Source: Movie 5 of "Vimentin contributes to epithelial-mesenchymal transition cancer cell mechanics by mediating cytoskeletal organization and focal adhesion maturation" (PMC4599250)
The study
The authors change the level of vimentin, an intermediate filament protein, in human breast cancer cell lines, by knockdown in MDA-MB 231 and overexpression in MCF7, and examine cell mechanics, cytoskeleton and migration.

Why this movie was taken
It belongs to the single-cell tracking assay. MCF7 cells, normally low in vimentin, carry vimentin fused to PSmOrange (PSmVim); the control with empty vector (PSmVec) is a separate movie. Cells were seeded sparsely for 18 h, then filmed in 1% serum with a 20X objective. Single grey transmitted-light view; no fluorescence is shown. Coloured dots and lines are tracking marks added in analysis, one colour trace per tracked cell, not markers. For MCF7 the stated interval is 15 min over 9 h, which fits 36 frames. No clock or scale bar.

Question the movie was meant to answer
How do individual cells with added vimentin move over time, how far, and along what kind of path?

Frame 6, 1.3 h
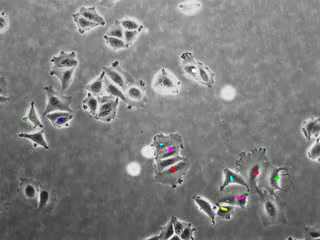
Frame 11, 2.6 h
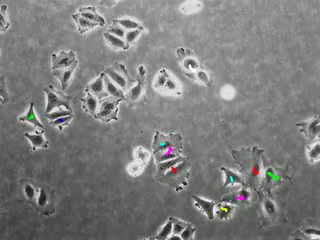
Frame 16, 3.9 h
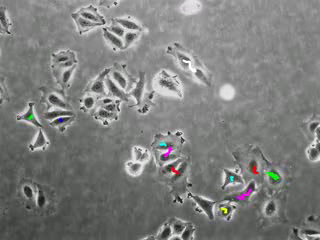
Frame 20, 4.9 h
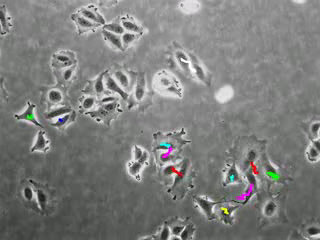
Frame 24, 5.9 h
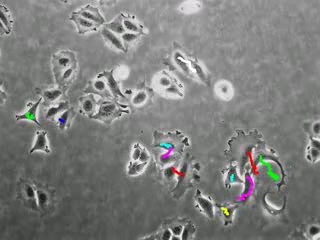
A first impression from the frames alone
Most far-travelling cells are neighbours, and their paths run side by side. Seen: three of the four longest tracks come from one loose group and run roughly parallel or converge, while the tracked triangular cell among them hardly moves. The follower shifts sideways when the fan cell does at the end. Inference: travel may be a local group behaviour (leader-follower contact, shared matrix or strain cues, or a clone with similar expression) rather than an independent property of each vimentin-positive cell. The still cell could be a low expresser or a mechanical anchor. This matters for the assay because tracks treated as independent would overstate the sample size.

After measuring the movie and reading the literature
Three farthest-moving cells were close neighbours
In one film meant to show how single vimentin-expressing breast cancer cells wander, the three cells of eleven that moved farthest were close neighbours heading roughly the same way, but neighbours in general did not move together, so this may be a local contact effect or chance, and in this film it does not account for the vimentin effect.

The tests that would show group behaviour either came out against it or cannot be run here. What is seen is real: in this PSmVim film (matched to Fig 6C) the flank, fan and follower cells have the three longest of 11 tracks, 41, 41 and 36 px, and start 21-45 px apart. The flank and fan cells run almost parallel (cosine 0.96), and hand-read nuclei give the trio a directional order of 0.95. The stage does not drift, and the triangular cell beside them moves only 8-12 px.

Whether they move as a group is much less clear. Only 3 of 7 cells in the loose group travel; two untracked members shift 1-2 px and the yellow cell goes the other way. Neighbours' displacement vectors agree more than chance below 45 px (p=0.016), but direction alone does not (p=0.38), only 7 of 13 neighbour pairs point the same way, and dropping any one trio cell loses significance. No timing pair of 15 reaches p<0.05; the best, fan-flank, is matched in rank by a pair including the still cell, and both partners set off before the fan cell. The follower's late sideways shift is 3-5 px. None of four other films clearly repeats the pattern, though control cells barely move and power is moderate.

I therefore put contact coupling of the fan and flank cells at about 45% and coincidence at about 40%. Residual E-cadherin in these cells (Fig 7) makes contact plausible, but cause is untested. Expression level, clone and anchoring cannot be judged without fluorescence.

The caution about counting cells as independent is fair: n is given as cells and the tail-to-tail plot discards position. It does not remove the difference between these two films. Without the trio the mean is 15.3 px against 4.8 in control (p=0.0003), without the whole group 17.0 (p=0.0016), and by cluster means p=0.036; distances are no more alike within clusters than between. One field each leaves field-to-field variation open.

Short-range velocity correlation in dispersed epithelial cells is published for MDCK (PMC5507264). In MCF7, vimentin is reported to weaken force transmission to neighbours and cell-cell association genes, which argues against a vimentin-specific gain in coupling. What is left as new is one possible example, three cells in one field. Many PSmVim fields with per-cell vimentin signal, comparing isolated with touching cells, would decide it.

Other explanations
1. Coincidence among few cells plus hindsight, about 40%. For: 11 tracks, post hoc, triple tightness 3%, leave-one-out loss of significance, six near-opposite neighbour pairs, no repeat. Against: fan-flank cosine 0.96 with visible contact.
2. More motile subpopulation or sister clone, perhaps with higher vimentin, about 10%. For: fan and flank are broad, spread cells; 3 of 7 neighbours move. Against: another broad neighbour at (270,205) moves 2 px; the line was selected and sorted. Untestable without fluorescence.
3. Shared matrix, strain or flow cue, about 5%. Against: cells between and beside the trio stay or move the opposite way.
4. Drift or tracking artefact, under 1%: drift at most 0.2 px and nuclei themselves move 40 px.
Separate bias: choice of tracked cells. Many clump and lower-left cells are untracked; the 5 untracked cells I read by hand moved 1-3 px.
The triangular cell as anchor or low expresser: no data either way.

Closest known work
PMC5507264 (opened, passages): nearest. Dispersed MDCK cells show significant velocity correlation between close neighbours and small moving clusters without large-scale collective motion. Same: short-range coupling in sparse epithelial culture. Differs: MDCK, no vimentin, many cells. What is left as new: only a possible example in vimentin-expressing MCF7, three cells in one field.
PMC9527304 (opened, passages): vimentin induced in MCF7; force not transmitted to neighbouring cells on vimentin expression; E-cadherin level unchanged. Differs: cell islands, forces. It argues against stronger coupling.
PMC9776984 (opened, passages): vimentin in MCF-7 lowers cell-cell association genes and raises migration; no neighbour analysis in the passages read.
PMC13639091 (opened, passages): vimentin raises collective spheroid invasion in collagen, unlike single-cell migration. Differs: fibroblasts and co-culture, 3D.
PMC12044391 (abstract only): velocity alignment and contact inhibition in corneal epithelial cells.
PMC5902037, PMC2817684 (abstracts only): what counts as N; pseudoreplication.

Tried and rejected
Drift (at most 0.2 px). Fan cell leading in time (flank and follower start earlier); my earlier 30-min flank lag is dropped because similar best-lag values occur for unrelated pairs. General neighbour alignment (7 of 13 pairs). Group-wide travel (3 of 7 cells). Distance clustering by group (ICC -0.18). Repeat in the four other films. Dependence of the PSmVim-PSmVec difference on this group (survives removal). Pixel-tip path length discarded as inflated by 2-px quantisation and colour noise. Limits: arc progress cannot show backtracking and the overlay lags the nuclei, which weakens all timing statements.

